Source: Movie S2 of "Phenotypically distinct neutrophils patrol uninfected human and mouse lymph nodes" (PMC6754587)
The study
The authors use flow cytometry, confocal imaging of fixed tissue and intravital two-photon microscopy to ask whether neutrophils occur in mouse and human lymph nodes without infection or injury and, if so, where they are and what they do.

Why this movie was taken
It is a baseline recording, with no immune stimulus or deliberate damage. It shows a popliteal lymph node in a living LysM-GFP mouse, a reporter strain in which the authors treat GFP-positive cells (green) as neutrophils. The text available does not say what the white and blue signals report, so they should be described by appearance only. Single panel; Z stack 50 µm; scale bar 50 µm. The time-lapse covers 30 min, played at 10 frames per second; the printed clock runs from 00:00:00 to 00:30:00. Many frames in the file are repeats (about 87 distinct of 287).

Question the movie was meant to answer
How do the green cells behave over time in an unstimulated lymph node, and does their number change during imaging?

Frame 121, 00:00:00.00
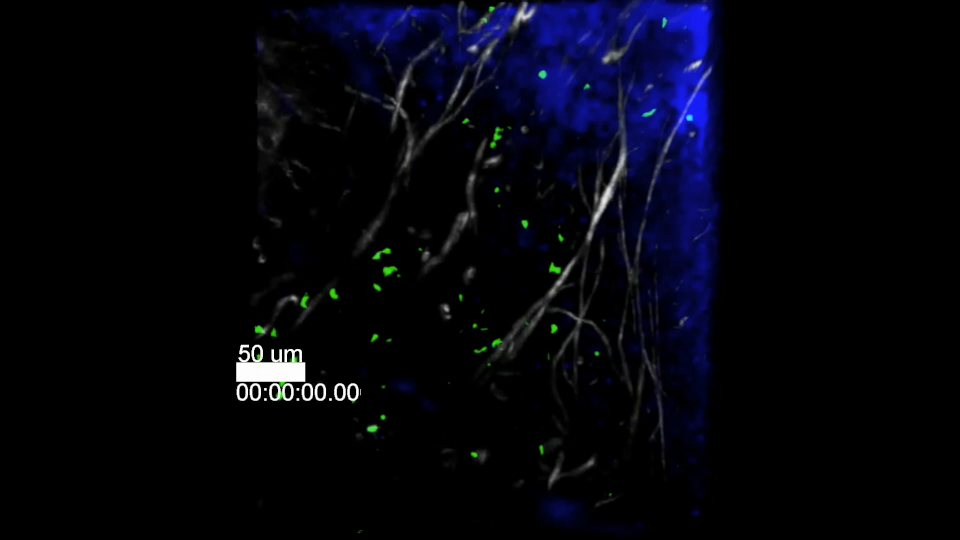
A resting popliteal lymph node, the filter for lymph draining the lower leg, already holds scattered neutrophils with no stimulus given. Lymphocytes, most of the node's cells, are unlabelled here and fill the dark spaces. Neutrophils are made in bone marrow and circulate briefly; other work shows they can enter nodes from blood through high endothelial venules or with lymph through afferent vessels [PMC8393351]. LysM drives GFP strongly in neutrophils but also marks monocytes and some of their descendants, so bright cells are read here as neutrophils.

At time zero, a few dozen GFP-positive bodies, many roughly 5–10 µm across, sit singly or in small loose groups. No dense cluster resembles the swarms neutrophils form around damage or microbes. Some are rounded while others are elongated or irregular, which suggests crawling, though one frame cannot show movement. Several lie beside the branching strands, which the movie's title card identifies as collagen, the node's fibrous scaffold rather than its vessels; overlap in a 50 µm stack does not prove contact. The diffuse signal along two sides is Qtracker, a blood tracer used to show high endothelial venules. Here it is mottled and outlines no vessel, so it is probably tracer that has leaked or lies out of focus, and no cell can be placed inside or outside blood.

The next 30 minutes test whether these cells patrol, stay put or pass through, and whether imaging itself recruits more.

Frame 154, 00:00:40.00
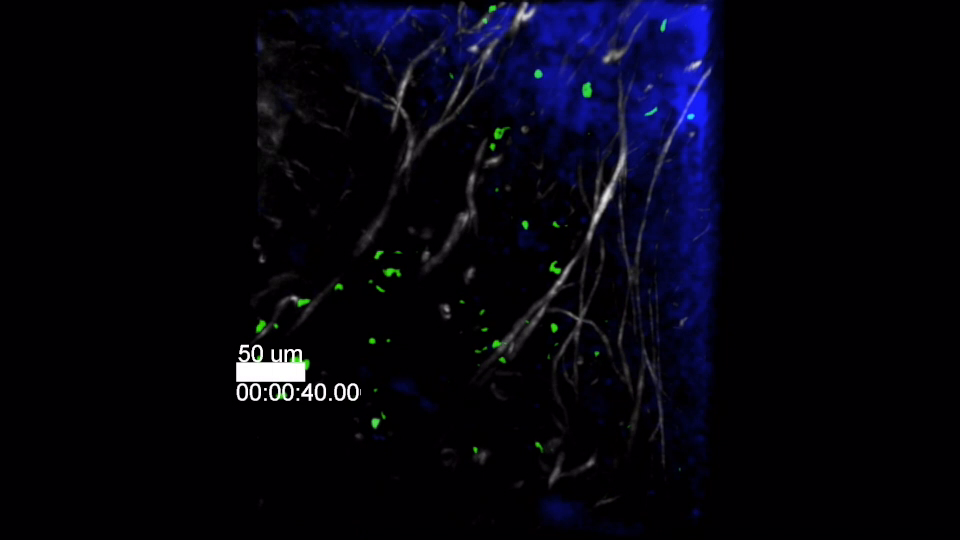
The neutrophils are already moving and remodelling within 40 seconds, as expected of amoeboid crawling. The collagen strands hold their positions, so tissue drift cannot explain this. Beside one strand, a cell shifts about 6 µm, roughly 9 µm/min if it kept that pace. Its neighbour swings its long axis by nearly a right angle with little net travel, while a few others barely move. Such shape changes probably reflect actin pushing out a new front while myosin II squeezes the rear, letting cells slip between lymphocytes with little adhesion. These slow shifts suit crawling better than being carried in blood; since no vessel wall is outlined, crawling inside a vessel is not excluded.

Headings differ between cells, with no convergence on a shared point, so there is no sign of swarming yet. Within the diffuse tracer signal, one small body becomes a full cell-sized one, probably because a neutrophil moved further into the imaged depth; that alone is not recruitment. The population looks similar in size overall.

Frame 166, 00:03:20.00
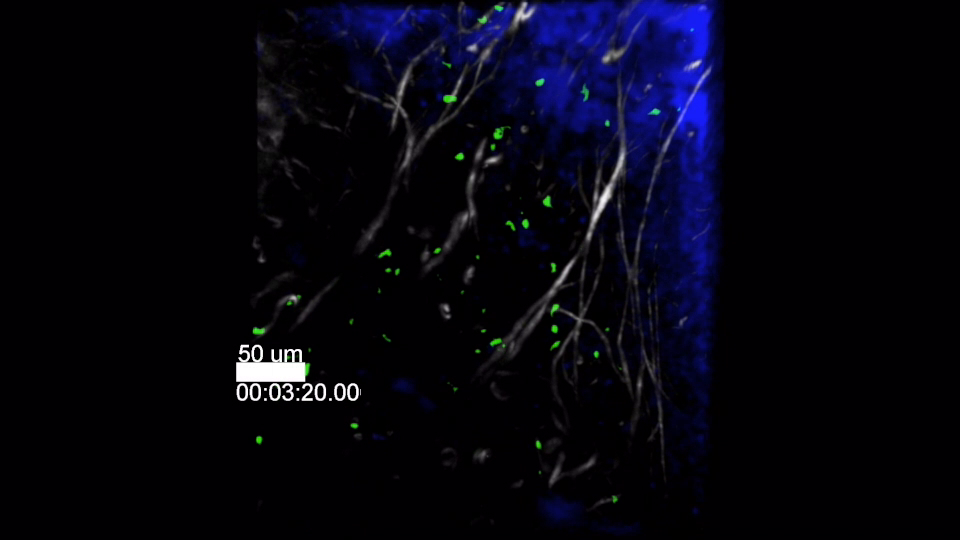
The resting neutrophils now separate into travellers and lingerers. One cell at the lower left of the node crawls steadily about 15 µm in 160 seconds (about 6 µm/min), alternating between stretched and compact shapes, as expected if front protrusion and rear contraction take turns. Another, between the central strands, hardly moves at first, then covers about 14 µm in the last 80 seconds. Others stay put but reshape, including one within the diffuse signal that goes from compact to thin and ragged. It is probably probing its surroundings, though partial movement out of depth could also thin it.

Beside the long strand, two bodies merge into one elongated mass, then reappear as separate cells, which suggests a brief encounter or overlap rather than cluster growth. The loose group on the other side of the node thins out as new bodies appear elsewhere. This looks like turnover through the imaged depth, with no clear net recruitment or swarm.

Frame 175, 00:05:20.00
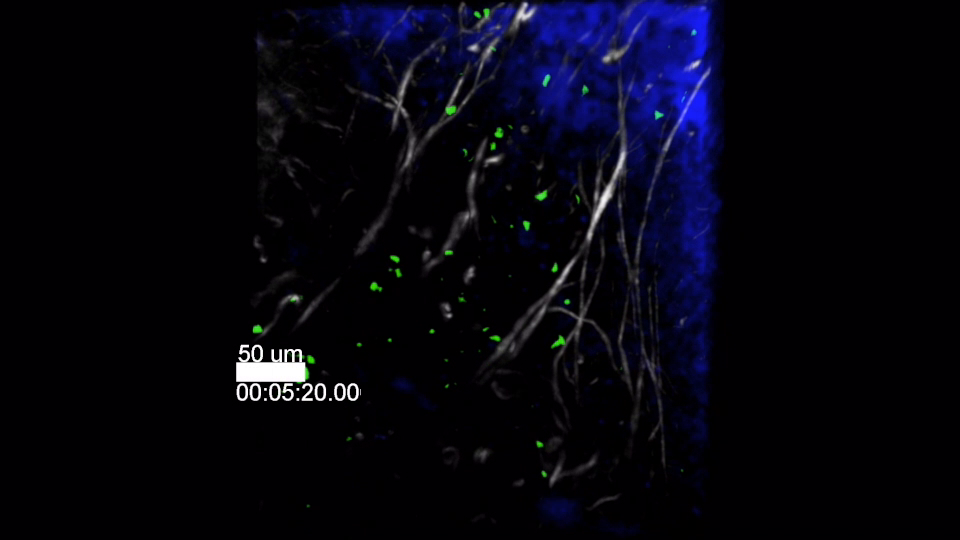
The neutrophils keep trading places through the imaged depth while a resident-looking subset holds position. Two cells near the central strands fade in step with shape change: one flattens from a curved body and is reduced to a thin sliver by 5:20, the other stretches and leaves a small crescent. Neighbours a few micrometres away stay bright and cell-sized, so these two probably crawled out of the stack rather than the focus shifting. Elsewhere, specks become cell-sized bodies, including one in the left-central group, so entries partly offset the losses.

Movement stays slow and reversible in form. A cell on the upper branching strand travels about 9 µm (roughly 4 µm/min), and a central one goes from compact to long and narrow, then broad, for only about 6 µm of travel. Beside the long strand, two bodies become one larger irregular mass, perhaps contact or overlap; no other cells converge on it, so this is not swarming.

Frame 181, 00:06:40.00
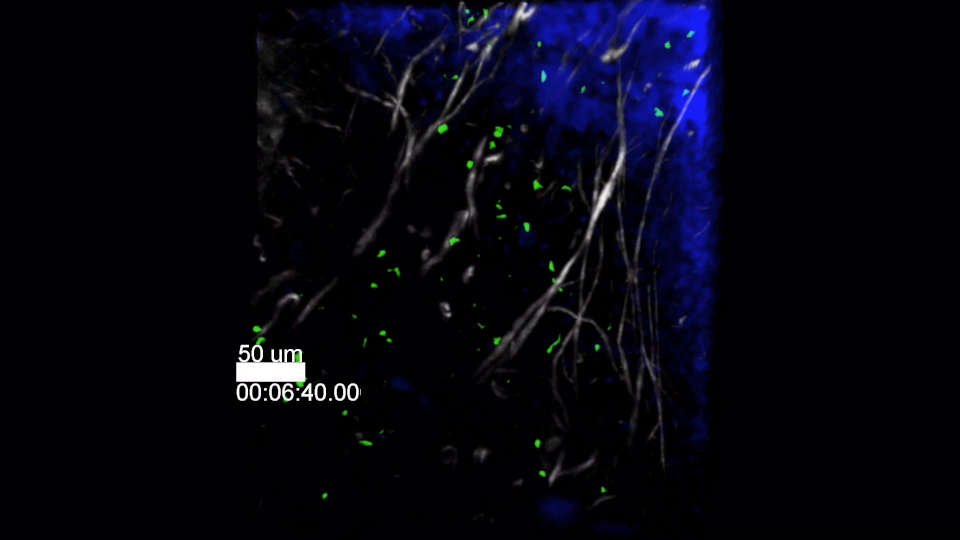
The neutrophils now show the crawling cycle in clear order. Between the central strands, one compact cell first sends out a thin arm with its body in place, and by 6:40 its body sits where the arm pointed, about 8 µm on (roughly 6 µm/min). Actin-driven protrusion followed by myosin-driven rear retraction would probably produce this. The cell on the upper branching strand stretches and advances about 14 µm along it, near 11 µm/min against 4 before, so individual cells change pace; the strand may guide it. A central neighbour hardly moves.

The sliver and crescent I read as departing cells are replaced nearby by fuller bodies, so those cells may have only dipped out of depth and returned, though newcomers are possible. The left-central group shrinks as bodies appear lower in the node and within the diffuse signal. More bodies are visible, but many are small and scattered, so recruitment is not established, and none converge on a swarm.

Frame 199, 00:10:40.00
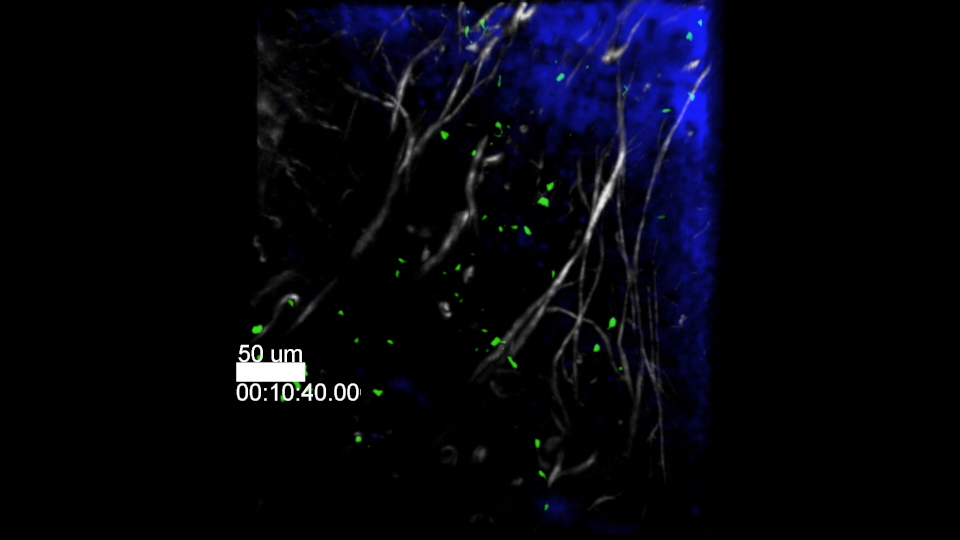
The neutrophils now show a lasting encounter without a swarm. Two cells between the central strands start about 20 µm apart; one crawls toward the other at roughly 9 µm/min, they meet by 8:00, and they remain side by side through 10:40. Adhesion or a shared local cue could hold them, though stacked depths may mimic contact. No further cells pile on, as would be expected if they were relaying a strong attractant such as LTB4.

Elsewhere, two small bodies give way to one broad body by 8:40, which then stretches, arches and breaks into fragments, probably a single cell tilting through the imaged depth with its thin parts too dim to see. A body beside the upper branching strand moves off at about 11 µm/min, while the cell on that strand gains only about 5 µm net, so that strand does not keep it travelling steadily.

A new cell fills in beside the long strands as bodies vanish from the left-central group, so turnover continues without net recruitment.

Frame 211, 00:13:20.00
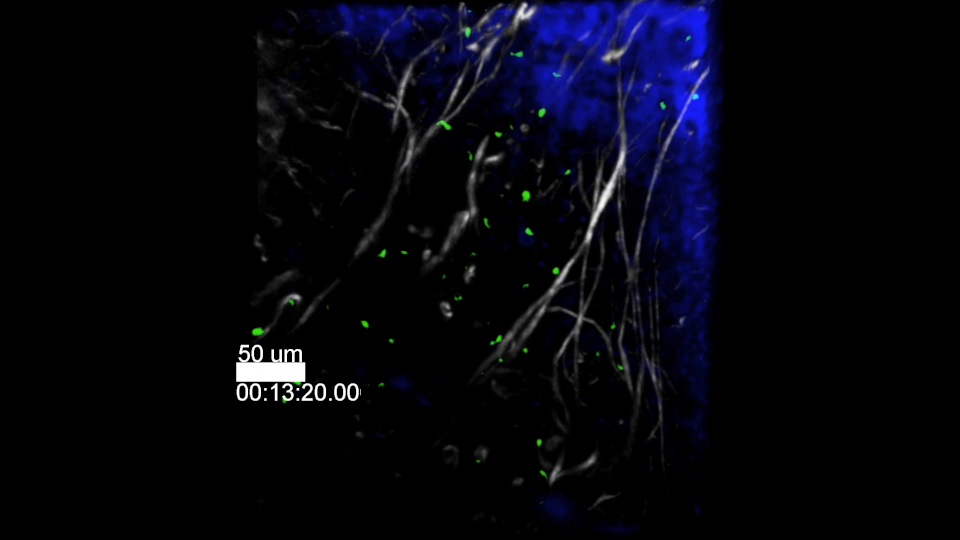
The neutrophil pair resolves without becoming a cluster, after about three minutes together. By 11:20 one partner is barely visible, while the other stretches, puts out short arms, and crawls about 13 µm before slowing and rounding up by 13:20. The faded partner may have left the imaged depth or lain over this cell; no others gather, which argues against sustained attractant signalling.

Another neutrophil crawls steadily from the diffuse tracer signal to its border, about 29 µm in 160 seconds (11 µm/min), elongated on the way and compact at the end. It leaves the tracer-rich region, but with no vessel outlined there this cannot be read as exit from blood. Beside the long strand, a sliver fills to a full body by 11:20, then stays put, so pausing persists alongside travel.

The main change in the population is a drop: between 12:00 and 13:20 full-sized bodies fall from about 22 to 13, the fewest so far, and GFP-covered area falls by about a third, with clear losses near the right-hand strands and lower left. The collagen and tracer stay nearly as bright, so general dimming does not explain it. Neutrophils probably left the imaged depth, or a small depth shift hid them; death or exit in lymph cannot be told apart from this.

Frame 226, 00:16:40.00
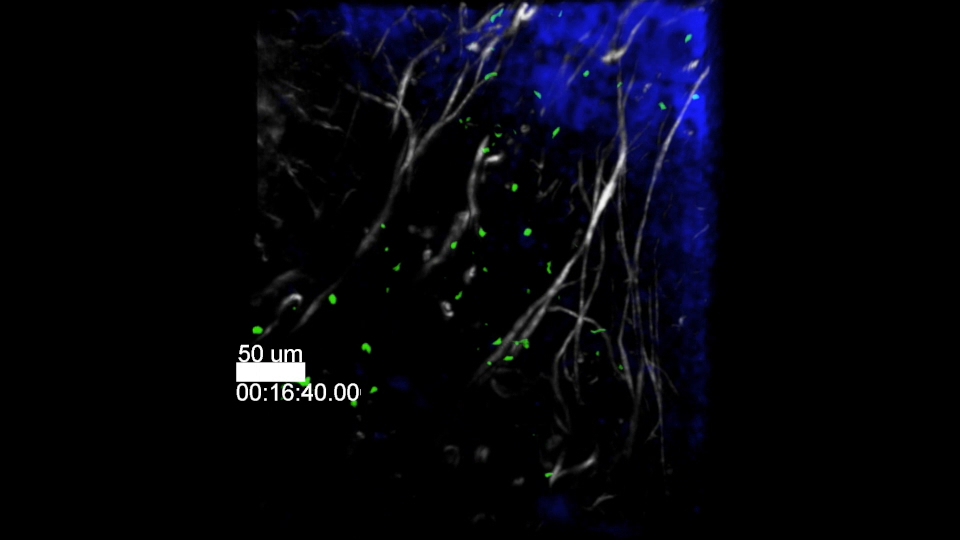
The neutrophils continue to crawl, pause and turn over through the imaged depth, and brief meetings still do not grow into clusters. The compact cell between the central strands turns irregular and briefly appears as two bodies, then one broad mass with short arms, probably one cell reshaping or two overlapping. A second cell drifts to within about 15 µm of it, but by 16:40 only one compact body remains there. Just below, another neutrophil keeps the place it has held since the first frame, so local tethering or a lack of directional cues may keep some cells parked.

The cell that reached the diffuse tracer signal's border now moves along and slightly away from it at about 5 µm/min, half its former pace. Another fills in beside the upper branching strand and stretches along it toward the tracer signal at about 11 µm/min, so cells travel both ways across this border.

In the lower left, specks become several full-sized bodies. The population stays sparse until 14:40, then partly refills: full-sized bodies rise from about 13 to 19 by 16:40, while the GFP-covered area stays below its starting level. Neutrophils returning through the imaged depth explain this more simply than recruitment.

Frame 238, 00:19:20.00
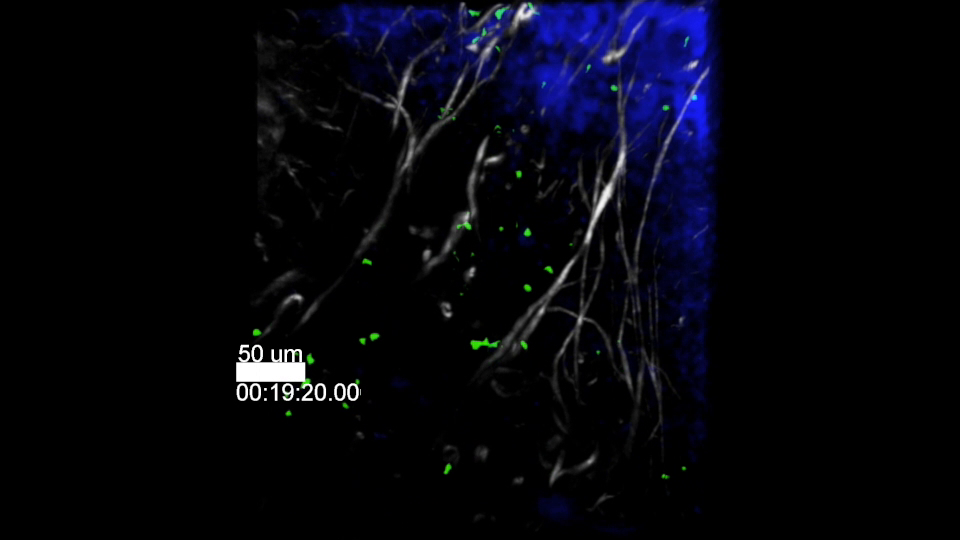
The neutrophils make and break small contacts without building a swarm. At the base of the long strand, a cell approaches a GFP-positive body that has held that spot since the first frame; about 15 µm apart at 18:00, they close up and by 19:20 form one continuous, jagged body about 24 µm long. A travelling neutrophil has probably stopped beside a stationary one, though overlap in depth could look the same. The earlier pairings near this strand lay some 50 µm away on its other side, so they do not mark the same spot. In the lower left, a compact cell becomes three-lobed at 17:20, then gives way to two bodies that stay within about 15 µm of each other. These were probably overlapping cells separating, since mature neutrophils do not divide.

Single cells keep the stretch-then-advance rhythm: one between the central strands elongates by 18:00, then is compact about 10 µm away by 18:40. Another crawls about 13 µm onto a strand and spreads arms across it, while the cell parked lower on that strand fades to specks. A central neighbour has now held its place for all 19 minutes, so pausing can be prolonged. More bodies appear at the upper edge as others vanish lower right, which suggests redistribution rather than clear recruitment.

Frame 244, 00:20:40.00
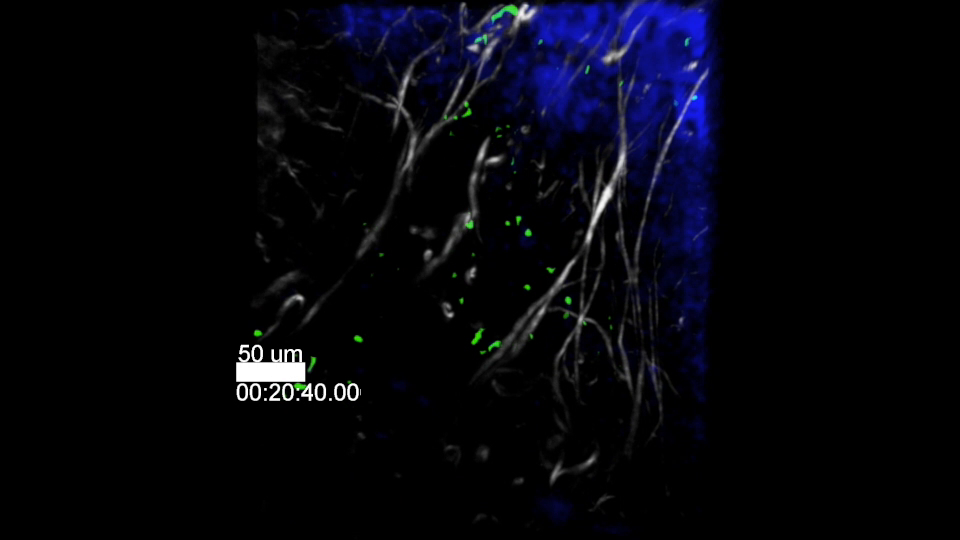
The neutrophils again separate after contact. The jagged body at the base of the long strand resolves by 20:00 into two cells about 16 µm apart. Both then stretch but stay close by, so they were touching or overlapping rather than seeding a swarm. At the upper edge several bodies give way to one curved mass about 25 µm long, either a strongly stretched cell or cells in overlap.

The cell that spread arms across the central strand draws them in and is compact by 20:40 with little travel, as myosin contraction after probing would probably produce. On the upper branching strand, fragments give way to a fuller body roughly 15 µm further along, about 11 µm/min if it is one cell. Two central cells stay parked throughout.

Two bodies appear beside the long strand after 20:00, while most along the lower edge and some in the diffuse signal fade or vanish. Losses at the lower edge may be a depth effect, so a true change in number is unproven.

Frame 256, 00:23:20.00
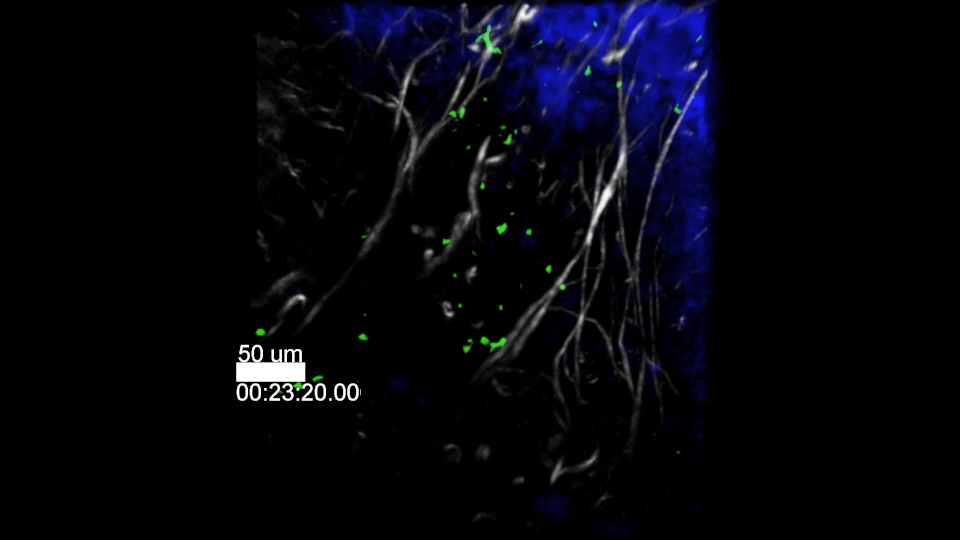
The neutrophils still mix long pauses with short bursts of crawling, and contact now yields a small row of cells, not a swarm. At the base of the long strand, one mass is about 23 µm long at 21:20 with a second body lying just beside it; by 22:00 they are two separate bodies about 15 µm apart, and by 23:20 three bodies span about 25 µm, two of them touching. The rearrangements keep close to the parked cell there. A confined path or weak local cue could keep them together; nothing else streams toward them.

At the upper edge, the curved mass gives way by 22:00 to a branched body about 20 µm further in, where signal remains to 23:20. If one cell, it moved near 17 µm/min, then probably stopped to probe; a body already there may have joined it.

In the central gap, one cell stays parked while specks beside it become a full-sized neighbour after 22:40. Specks in the right-hand diffuse signal likewise become one body, suggesting entry into the imaged depth. With small bodies fading elsewhere, there is no clear net recruitment.

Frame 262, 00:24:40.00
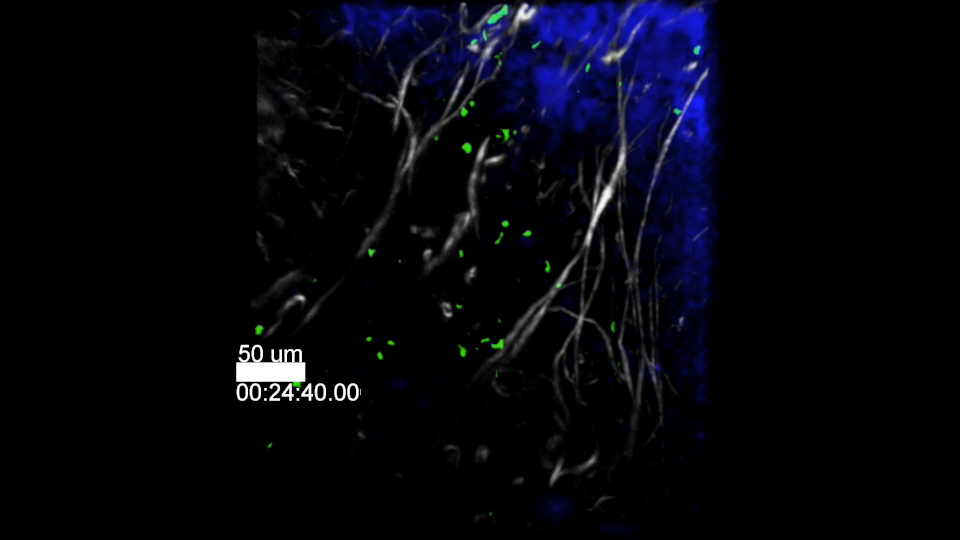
The neutrophils keep changing shape and heading, with no sign of a lasting gradient. The branched body inward of the upper edge gives way by 24:00 to one stretched for about 30 µm toward the border, and by 24:40 most of the signal is a broad mass there, roughly 20 µm away (about 15 µm/min). One cell doubling back would look like this, as would one cell of several overlapping here moving off; small remnants behind could be a trailing tail or other cells.

In the central gap, a compact cell extends downward, then appears as a round body and a thin one about 11 µm apart, probably overlapping cells parting or one cell whose bridge is too dim to see. Its right-hand neighbour stays parked.

In the lower left, one body becomes a loose trio spaced about 15 µm apart, while the row beside the long strand gains no cells. Bodies fade elsewhere, so exchange through depth still explains this better than swarming or net recruitment.

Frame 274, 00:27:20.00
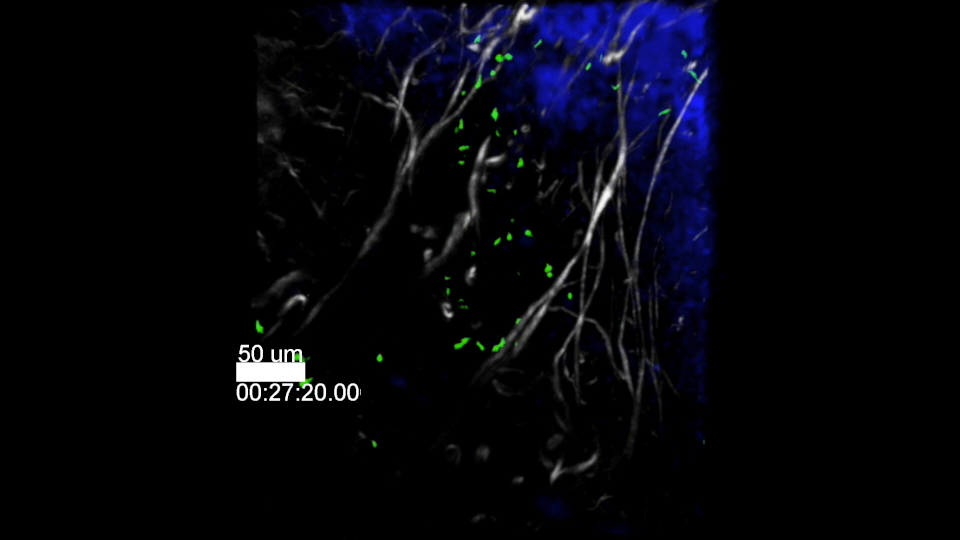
The neutrophils become more numerous in one part of the imaged depth while thinning in another. Most of the change falls between 26:00 and 27:20, when a loose scatter fills in beside the upper branching strand and the lower-left trio falls to one body. Many newcomers are small and none converge, so a regional shift through depth still fits, though local entry cannot be excluded.

Inward of the upper edge, a large body fills in by 25:20, as the border mass vanishes about 34 µm away. One cell would need roughly 50 µm/min, far above the crawling seen so far, so different cells are probably involved. That body resolves into two by 26:00.

In the central gap, the stretch-then-advance rhythm continues: one cell elongates, then is compact about 9 µm on, beside its still-parked neighbour. Nearby, a cell leaves the long strand at about 6 µm/min and by 26:00 meets a cell that has been parked beside the strand since the start. They remain paired without attracting a swarm.

